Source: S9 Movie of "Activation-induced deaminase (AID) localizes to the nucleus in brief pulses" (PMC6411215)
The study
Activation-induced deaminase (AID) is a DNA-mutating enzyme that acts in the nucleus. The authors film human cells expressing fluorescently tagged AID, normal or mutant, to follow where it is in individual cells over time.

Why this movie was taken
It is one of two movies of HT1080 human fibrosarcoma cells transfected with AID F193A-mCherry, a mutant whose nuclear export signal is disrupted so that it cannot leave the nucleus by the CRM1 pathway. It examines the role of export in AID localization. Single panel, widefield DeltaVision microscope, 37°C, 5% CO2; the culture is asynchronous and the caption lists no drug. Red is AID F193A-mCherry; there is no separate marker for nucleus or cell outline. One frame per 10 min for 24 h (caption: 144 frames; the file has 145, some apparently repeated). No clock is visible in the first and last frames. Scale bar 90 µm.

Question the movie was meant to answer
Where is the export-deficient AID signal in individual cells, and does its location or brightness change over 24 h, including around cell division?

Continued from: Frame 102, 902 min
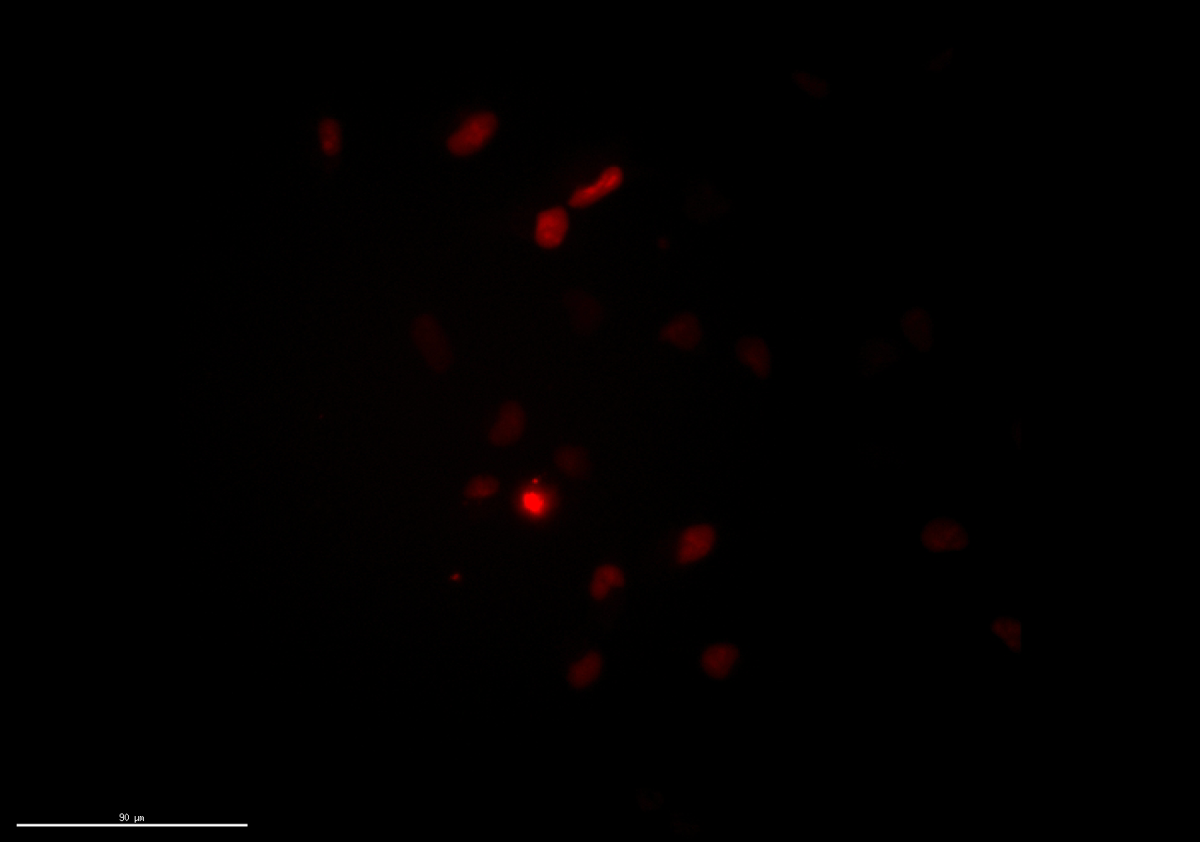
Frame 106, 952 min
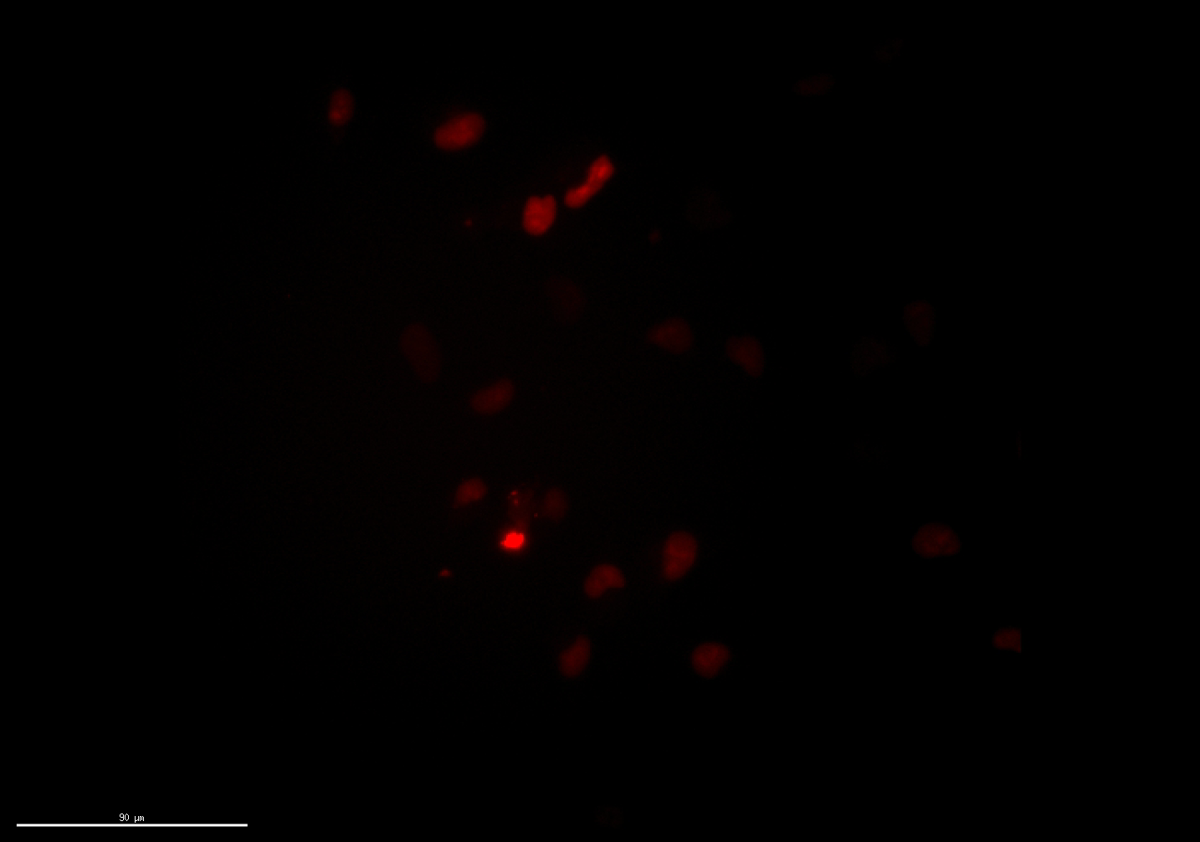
The daughter that inherited the intense mass becomes visible. As the mass moves down about 17 µm, it uncovers a pale, smooth area from 927 min just above it, with several small bright bodies along its upper edge. By 952 min this lies between the mass and the dim oval nucleus to the right, distinct from both. It is probably this daughter's re-formed nucleus, the sister of the compact nucleus on the other side, although cytoplasmic signal could contribute. Its position between mass and satellites makes it the best candidate for the owner's nucleus.

The oval to the right is the upper daughter of the first pair. It follows the mass over a similar distance and stays about 21 µm from it, so shared movement alone does not show that they belong to one cell. The compact daughter nucleus hardly moves.

The repaired daughter of the bright cell keeps AID F193A-mCherry inside its rod-shaped nucleus, still about 25 µm long and now waisted, so the reseal has held for about 50 min. Its sister develops a notch at its rim without visible leakage. Other nuclei remain AID-positive, and no new division is evident.

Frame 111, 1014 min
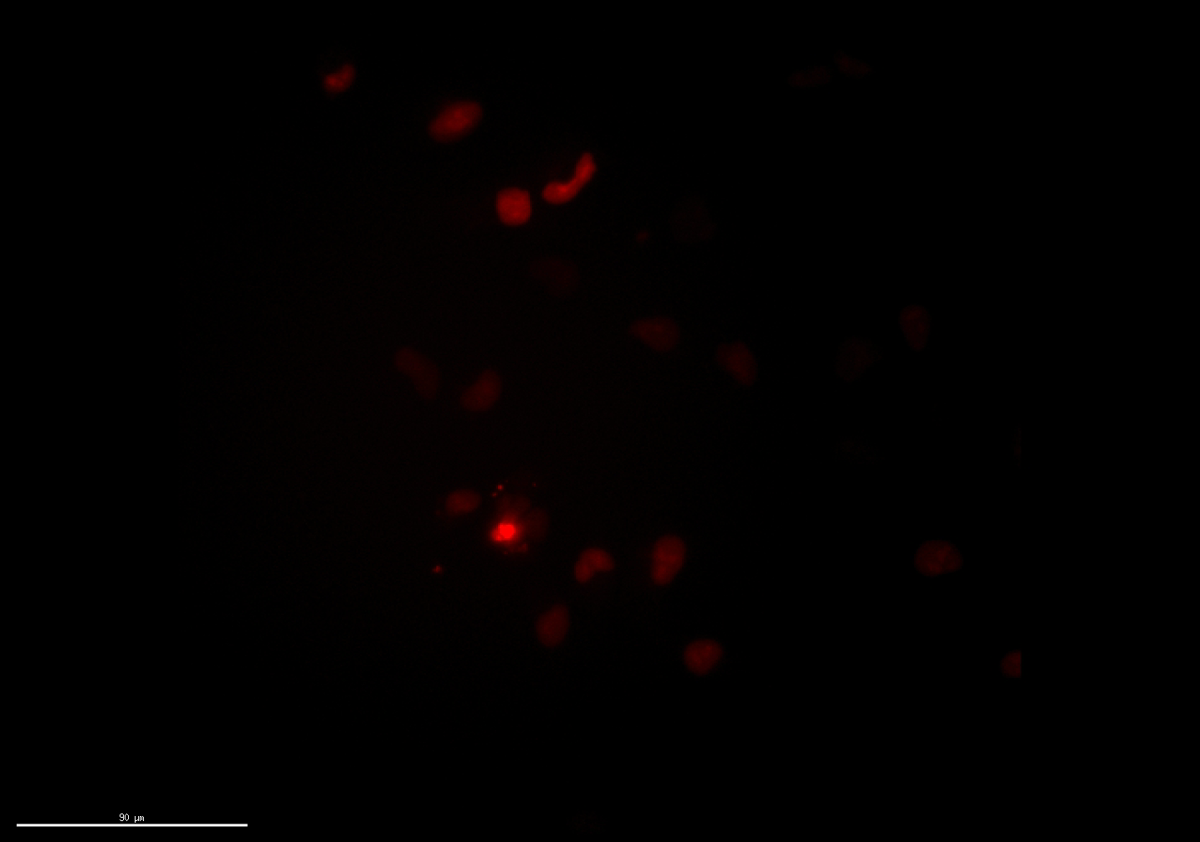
The pale nucleus of the mass-bearing daughter stays pressed against the intense mass. From 977 to 1014 min it lies at the mass's upper right, with small bright bodies above it and others appearing along the mass's lower edge. Its persistent contact, while other nuclei come and go, supports one cell holding a juxtanuclear aggregate of AID F193A-mCherry with satellites in its cytoplasm. The oval nucleus of the first-pair daughter also closes on the mass, from about 21 to 12 µm, but two pale outlines can still be told apart, so this is probably a neighbour crowding in.

The repaired daughter bends its rod-shaped nucleus, still about 26 µm long, into a shallow arc without visible leakage. Its envelope has therefore held AID for nearly two labelled hours despite further deformation. The sister loses its notch by about 989 min and rounds to 13-14 µm, so that indentation was reversible.

Other nuclei retain AID as one migrates about 13 µm and another bends into a kidney shape. No new division is evident.

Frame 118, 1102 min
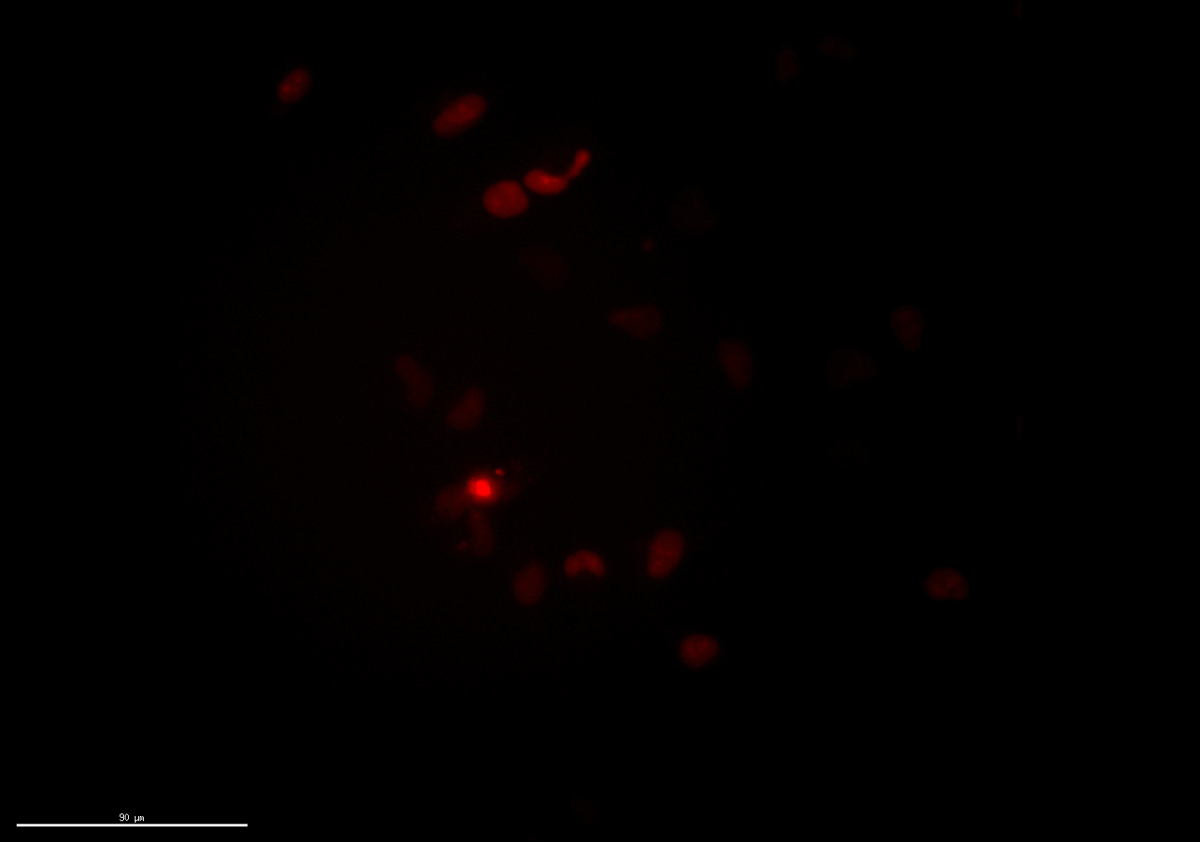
The repaired daughter leaks again. At 1039 min AID F193A-mCherry fills the cell beyond the thin end of its nucleus, filling a cell-shaped outline, and the haze fades gradually to 1102 min. This is a second apparent rupture of the same nucleus, weaker than that at 864 min and again followed by clearance. As it recovers, the nucleus pinches into two unequal lobes joined by a thin neck: the inner part fills out against the sister while the outer end thins. Cell stretching or crowding probably causes this, perhaps helped by a weakened lamina. The sister briefly notches, then expands to about 17 × 14 µm.

The intense mass moves about 17 µm toward the upper left. It now lies against the compact nucleus, now wider and dimmer, which is the other daughter of the same division, while the first-pair daughter's nucleus emerges below it and elongates. The mass's own cell still extends the other way, as dim signal with speckled satellites toward the upper right, so contact with the compact nucleus probably reflects crowding. The fragment shed earlier lies next to the elongated nucleus by 1102 min.

Other interphase nuclei retain AID while moving up to about 17 µm, without a new division.

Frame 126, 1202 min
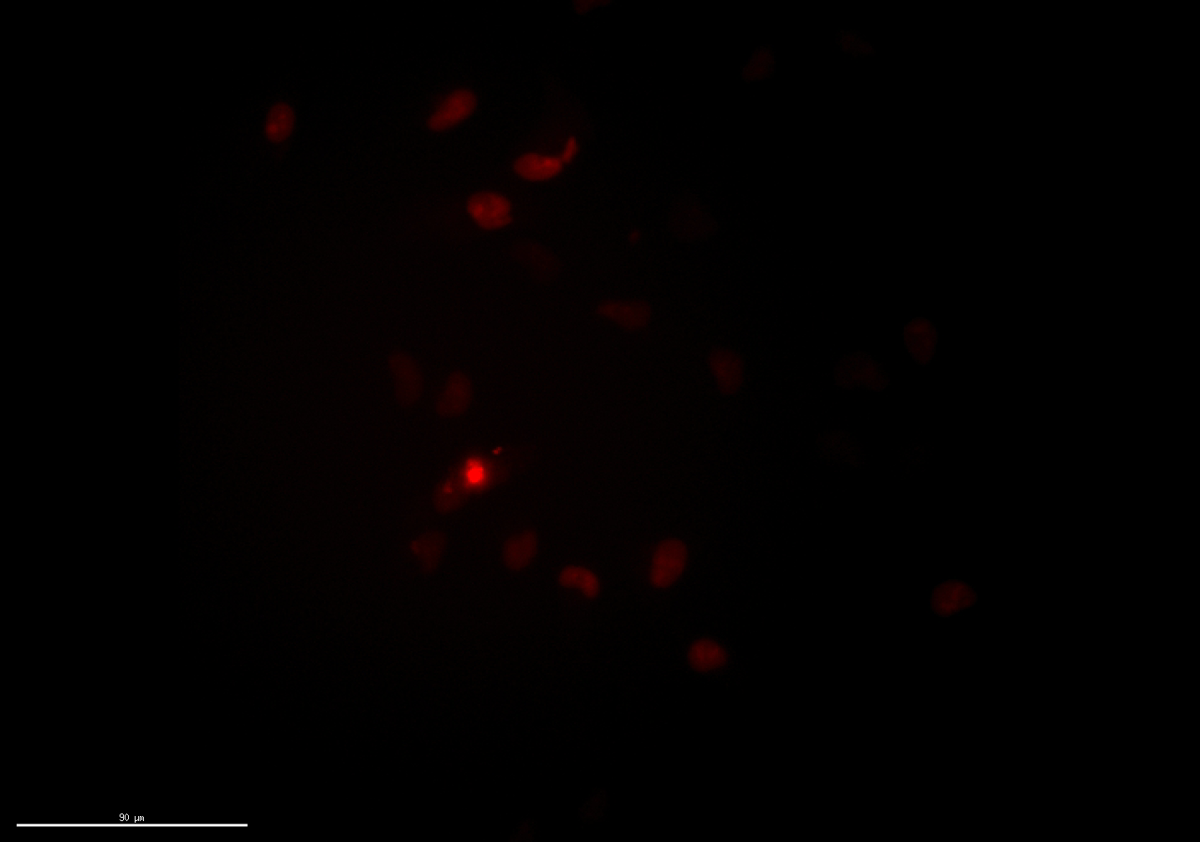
Both daughters of the bright cell leak AID F193A-mCherry in interphase, independently of CRM1. The two-lobed nucleus spills at 1114 min and again at 1190 min, each time filling the cell beyond its thin end with haze that fades over the following frames; some still remains at 1202 min. With 864 and 1039 min, this makes four apparent ruptures of one nucleus, so its repairs hold but its envelope stays fragile, perhaps from a weak lamina at the thin lobe. The sister indents by 1139 min; at 1152 min its nucleus loses about a quarter of its signal in one frame and haze surrounds it. It is brightening by 1165 min and its patches stand out again by 1202 min, which fits a smaller rupture and reseal. The adjacent nucleus does not dim in that frame, which argues against defocus.

Beside the intense mass, the elongated first-pair daughter moves away, from about 17 to 35 µm, carrying a bright spot that is probably the fragment shed earlier. The compact nucleus stays about 13 µm from the mass, overlaid by a small bright body, while the mass's own cell stretches away from it as a dim, speckled process.

Other nuclei retain AID, one migrating about 16 µm, without a new division.

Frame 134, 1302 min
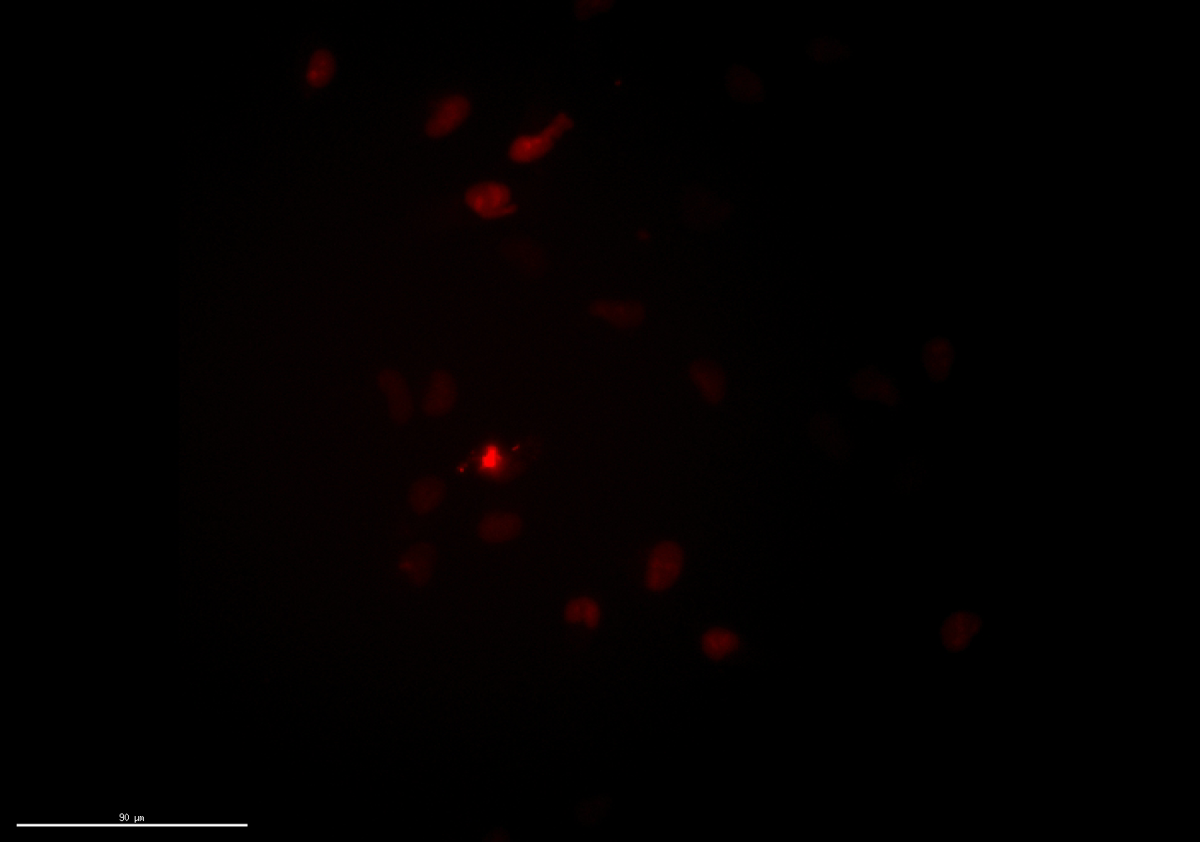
Both fragile daughters now hold AID F193A-mCherry in their nuclei again. The haze beyond the two-lobed nucleus clears without the nucleus fading, which fits another reseal with re-import of AID, although thin cytoplasm could hide some residual signal. The thin neck widens by about 1252 min, turning the two lobes into one continuous club about 29 µm long. The pinch was therefore probably mechanical and not nuclear fission. Its sister keeps its patches bright but develops a cleft and a pointed flap at its rim, without clear new leakage.

The intense mass and the compact nucleus part, from about 13 to 28 µm, mostly after 1240 min. The small bright body that had overlaid this nucleus stays with the mass, so it was a satellite in the neighbouring cell. The two daughters of the mass-bearing cell have now separated: one with a clean nucleus, the other with the mass and its satellites. Dim signal just below the mass is probably the second daughter's nucleus, though glare may contribute.

Other nuclei retain AID, one while migrating about 26 µm, and no new division is evident.

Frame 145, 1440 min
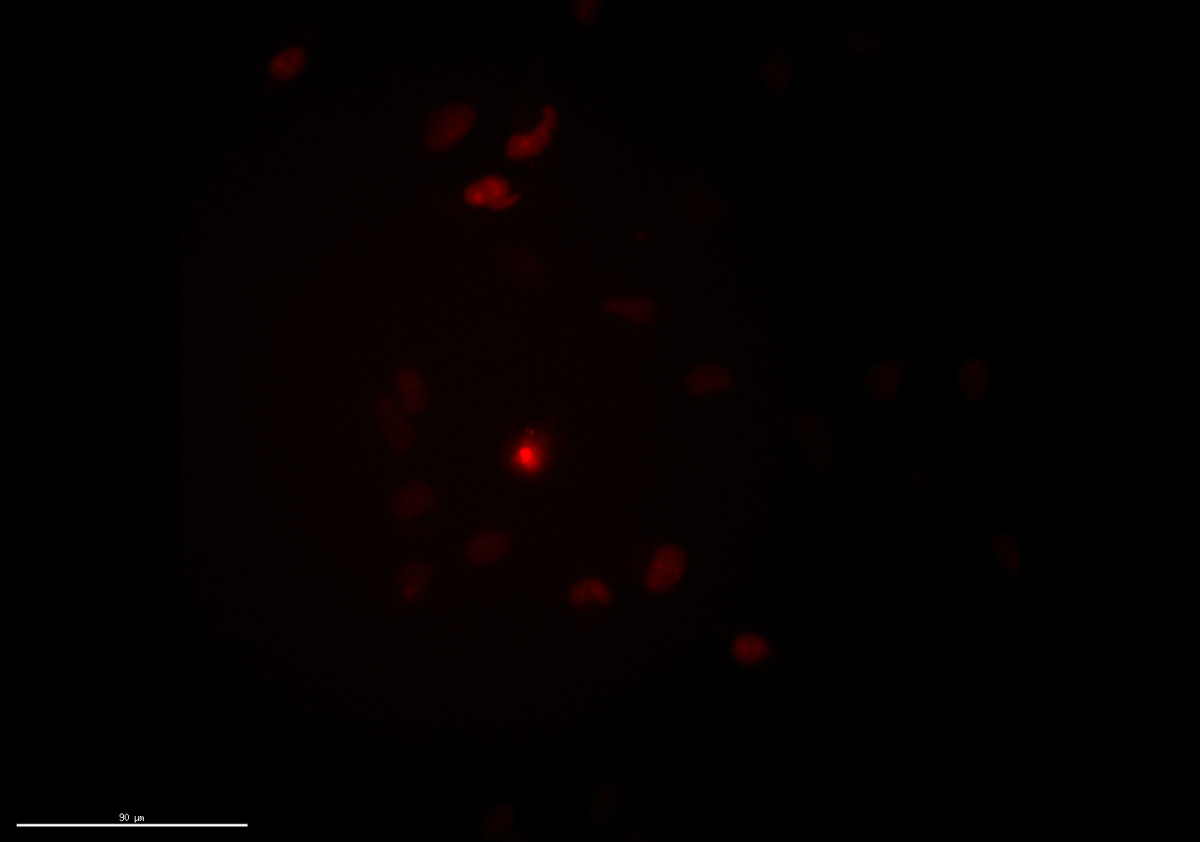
The daughter carrying the intense mass probably rounds up at the end of the movie. By 1352 min its speckled process and scattered satellites have drawn in, and a smooth, dimmer body about 19 µm across surrounds the compact core. It keeps this form to 1440 min without cleaving. It was born only at about 801 min, so a second mitosis would be early; retraction or early death fits better, and out-of-focus glare from a thickened cell could enlarge the halo.

The two fragile daughters keep AID F193A-mCherry nuclear while their nuclei deform further: the club bends into a hook about 28 µm long, and the sister's cleft deepens around its flap, without clear new haze. The bright nucleus at the right edge migrates out of view, so its disappearance is not AID loss.

Across the interval followed, AID left interphase nuclei only during apparent envelope ruptures, and otherwise dispersed at mitosis before returning. Levels in undivided nuclei did not all hold. Since 0 min the upper central nucleus has lost about two-thirds of its summed signal and the one toward the right about 40%, while others lost about 15-25%. Such unequal loss cannot come from uniform bleaching alone, so turnover outpacing synthesis in some cells is likely, though transient expression running down would look the same.

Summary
AID enters the nucleus through nuclear pores and normally leaves by CRM1. F193A blocks that exit, so AID F193A-mCherry settled in nuclei and mostly stayed there while cells migrated and nuclei bent and notched (0-1440 min). At mitosis, envelope breakdown released it and re-import returned it. The brightest cell filled with AID by 689 min with its summed signal unchanged within about 4%, cleaved by 739 min, and had nuclear AID in both daughters by 764 min. A fainter cell divided by 714 min, two dimmer ones by about 351 and 401 min, one just before 0 min, and the cell carrying the intense mass probably by 801 min. Newborn nuclei also spilled AID without dividing: both first-pair daughters (138, 175 min), one bright-cell daughter repeatedly (864, 1039, 1114, 1190 min) and its sister (1152 min). Each recovered, probably by rupture and resealing.

Time labels count from the 30th frame. At the captioned 10 min per frame, 0-1440 min spans about 19 h and durations are about a fifth shorter than labelled.

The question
The movie answers location clearly: export-deficient AID is nuclear in interphase (0, 313, 952, 1440 min), cell-wide in dividing cells (689-751 min), and nuclear again in daughters (764-801 min). In the companion wild-type movie AID fills the cytoplasm around dark nuclei, and in a double-transfectant movie wild-type AID is cytoplasmic in the same cells whose nuclei hold F193A. The export signal therefore accounts for the difference, although this movie has no nuclear or envelope marker.

Brightness is answered partly. Dimming at division and spreading is redistribution. Undivided nuclei declined unequally by 1440 min, the upper central one by about two-thirds, the one toward the right by about 40%, others by 15-25%. Uniform bleaching cannot explain that spread, but turnover and falling synthesis cannot be separated. In other cells nuclear AID is degraded more slowly in G1 than in S or G2-M (PMC4565580), so cell-cycle stage could contribute.

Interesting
1. Interphase nuclear ruptures. Daughters of two separate divisions leaked and resealed, and one nucleus did so about four times. A weak lamina or faulty envelope assembly after mitosis could cause this. I am fairly confident of the events at 138, 175 and 864 min, moderately of the later ones. Film NLS-GFP with tagged lamin, cGAS and CHMP4B, comparing F193A, catalytically dead AID and mCherry alone.

2. The intense mass. It fragments and regathers (438-501 min), rides through a slow mitosis, passes to one daughter with its satellites (801-952 min), and ends in a rounded cell. This asymmetric inheritance fits an aggresome of misfolded AID better than dead-cell debris. Confidence is moderate, and its owner before about 600 min is uncertain. Use membrane and death markers, vimentin and HDAC6 staining, and nocodazole.

3. Patches inside nuclei. Bright patches fade in the dividing bright cell by 701 min and return in a daughter by 801 min, as nucleoli re-forming would. I am moderately confident. Co-image fibrillarin or nucleophosmin, and use FRAP to test whether AID is held there.

